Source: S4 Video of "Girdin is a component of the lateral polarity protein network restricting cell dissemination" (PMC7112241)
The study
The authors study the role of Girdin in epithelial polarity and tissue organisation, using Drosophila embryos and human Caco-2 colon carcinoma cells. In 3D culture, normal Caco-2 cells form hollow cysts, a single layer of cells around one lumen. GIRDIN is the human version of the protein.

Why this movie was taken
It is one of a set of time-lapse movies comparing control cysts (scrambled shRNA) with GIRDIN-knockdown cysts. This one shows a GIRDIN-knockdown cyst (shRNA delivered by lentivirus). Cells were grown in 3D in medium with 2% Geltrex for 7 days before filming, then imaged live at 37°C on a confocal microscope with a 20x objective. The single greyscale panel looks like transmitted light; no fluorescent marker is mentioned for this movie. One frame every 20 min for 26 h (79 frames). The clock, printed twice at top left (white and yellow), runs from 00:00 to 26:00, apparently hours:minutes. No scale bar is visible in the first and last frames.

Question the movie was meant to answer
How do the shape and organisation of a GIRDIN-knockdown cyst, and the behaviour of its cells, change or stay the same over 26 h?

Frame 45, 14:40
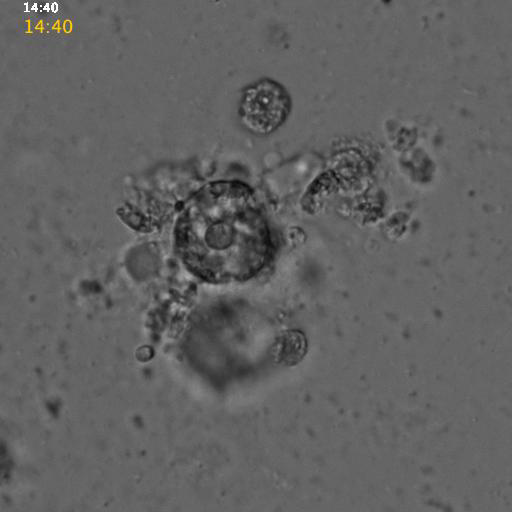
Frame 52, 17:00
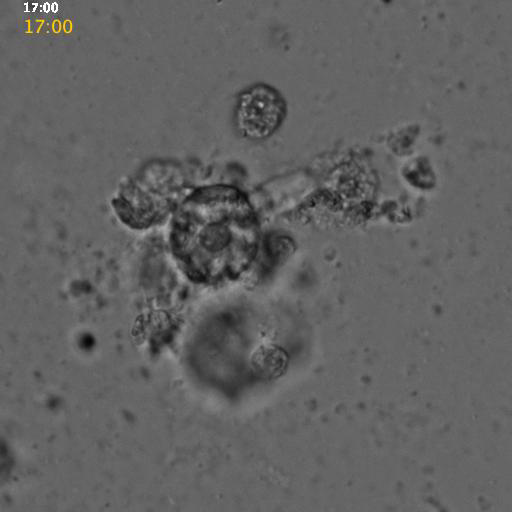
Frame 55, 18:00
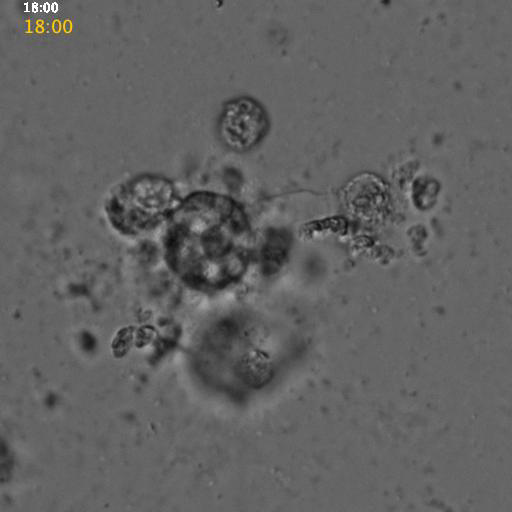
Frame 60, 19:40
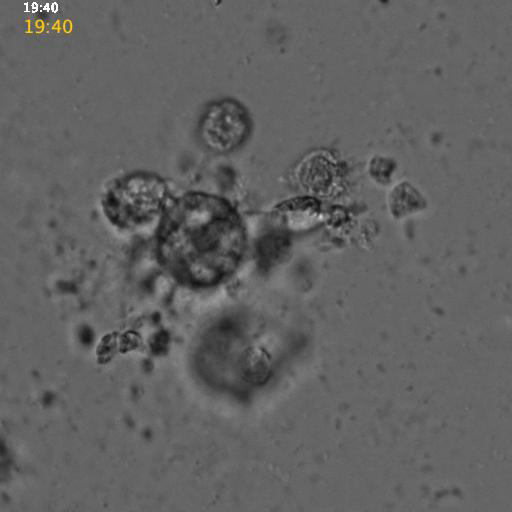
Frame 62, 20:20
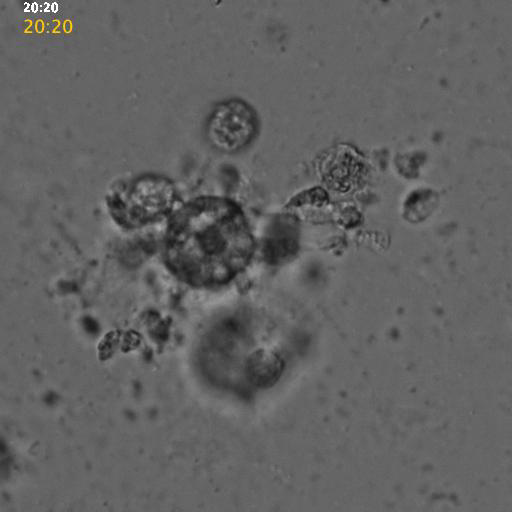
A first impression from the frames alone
A long-lived clear finger pivots at its root while the cyst body does not turn. Frames: a blunt, smooth, organelle-poor finger, about as long as the cyst is wide, is seen whole at 13:40, 18:40, 21:00, 24:40 and 26:00, always from the same shoulder but in different directions. From 22:40 to 26:00 its axis swings from nearly along the spindle cell to well outward. Over the same hours the bright compartment near the opposite rim keeps its place, so the swing is not simply the cyst rotating. Knowledge: ordinary blebs extend and retract within minutes. Inference: this is a stable, hinged, cell-scale protrusion, such as a non-retracting bleb, a leader-bleb-like process or a fluid-filled evagination. Nothing in the background predicts it, and its driver (cortex, flow or matrix) is unknown.

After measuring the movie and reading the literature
Clear finger keeps re-aiming from a broken cyst
In one GIRDIN-depleted cyst that had broken up, one spot on the main remaining clump showed a large clear finger whose direction, length and shape often changed between pictures 20 minutes apart; the source paper already counts such "transient cellular extensions" in knockdown and control cysts.

What cannot be tested comes first: with 20 min frames, one focal plane and no dye, this movie cannot tell one lasting finger from repeated regrowth, nor fix its root in 3D or its content. The count is one site on one cyst in one movie.

Within that limit the finger is real. After the cyst fragments, the main body carries a clear, blunt, smooth process on its right/upper-right shoulder. It begins earlier than reported: curved at frame 37, branched at 38. I could outline it in 9 of 43 frames; it is 52-85 px long beside a cyst of radius about 46-48 px. Its core is smoother than the cyst in most of those frames. No frames are repeated, and drift is small.

The pivot is not a steady swing. In frames 72-79 the direction goes 0, 4, 40, 48, 24, 28, 0, 40 degrees: 4 of 7 steps are at least 24 degrees, with 4 reversals. A persistence test compared the shoulder with the cyst interior from frame to frame. The shoulder changed more in every block but one; in frames 43-48 the two matched (0.80 and 0.81). That speaks against constant re-aiming: for about 2 h the process stayed put. My impression of a second still stretch, 69-73, was not supported. The reader was right that the cyst does not turn in plane: its inner spot stays within 16 degrees. At 70-79 the finger meets the cyst rim, but at 56-62 its root overlaps a dark out-of-focus body.

Similar extensions occur in 2 of 3 other movies: knockdown S2 and briefly in control S1. S3 shows only blurred lobes. So a link to GIRDIN loss cannot be claimed from this finger.

The source paper shows and counts the class: Fig 5A-B arrow extensions, and Fig 5E-F report them in 41% of control and 73% of knockdown cysts. Fig 5C contains this finger, unmarked. S2 and S3 Figs add no live imaging of it. What is left as new is modest: long activity at one shoulder of one broken cyst.

Best reading: a bleb-like cellular extension of the counted kind; the bleb mechanism is inferred. Protruding and retracting blebs on KRAS-mutant spheroids are a parallel, as are leader blebs in confined cells. A stable hinged bleb or a fluid-filled outpocket is not excluded. Low interest: real, but of a kind already counted.

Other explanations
1) One stable, hinged or leader-like non-retracting bleb (about 13%). For: stillness at 43-49, same shoulder. Against: reversing direction, variable length, curved and branched forms at 37-38. Migration and confinement not shown.
2) Fluid-filled evagination or blister (about 10%). For: clear core, smooth outline, large apparent size. Against: quick re-aiming, no visible wall layers. Not tested; needs a lumen dye.
3) Process of a neighbouring or dying cell in projection (about 6%). For: root is confused with a dark out-of-focus body at 56-62, and the finger touches the spindle or granular cell. Against: at 70-79 its edges run into the cyst rim. No z-stack.
4) Optical or registration artefact (about 1%): outlined moving body, no repeated frames.
5) In-plane cyst rotation: came out against, inner spot range 16 deg v 48 deg for the finger.

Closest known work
Nearest, opened: PMC7112241 (source). Same cells and kind of extension, shown and counted. Left as new: only that, in one fragmented cyst, activity stays at one shoulder for about 14 h, with one 2 h still stretch and re-aiming otherwise.
PMC12784968 (opened at passages): KRAS G12V endothelial spheroids make large surface blebs that protrude and retract, mostly calcein-positive and reduced by ROCK inhibition; different cells and trigger.
PMC4522647 (opened at passages): leader blebs of confined, non-adherent melanoma cells; single migrating cells.
PMC9337749 (opened at passages, review): intermittent versus non-retracting blebs.
PMC5354266 (opened at passages): NOX4 loss and blebbing amoeboid liver carcinoma cells; no such finger in what I read.
PMC4328143 (not opened, abstract opening only): stable-bleb migration in zebrafish.
Searching Girdin with blebbing gave no direct match.

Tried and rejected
Centroid angle and reach were contaminated by neighbours and saturated at the window edge. Sector brightness failed its null in frames 75 and 79. My earlier reading of 69-73 as a still stretch was not supported by the persistence test (median 0.53 v 0.89). Volume was not relied on (defocused width, borrowed scale). Duplicate frames and drift rejected. Searches on rotating blebs, Girdin with blebbing, colorectal clusters and fluid blisters gave nothing closer.

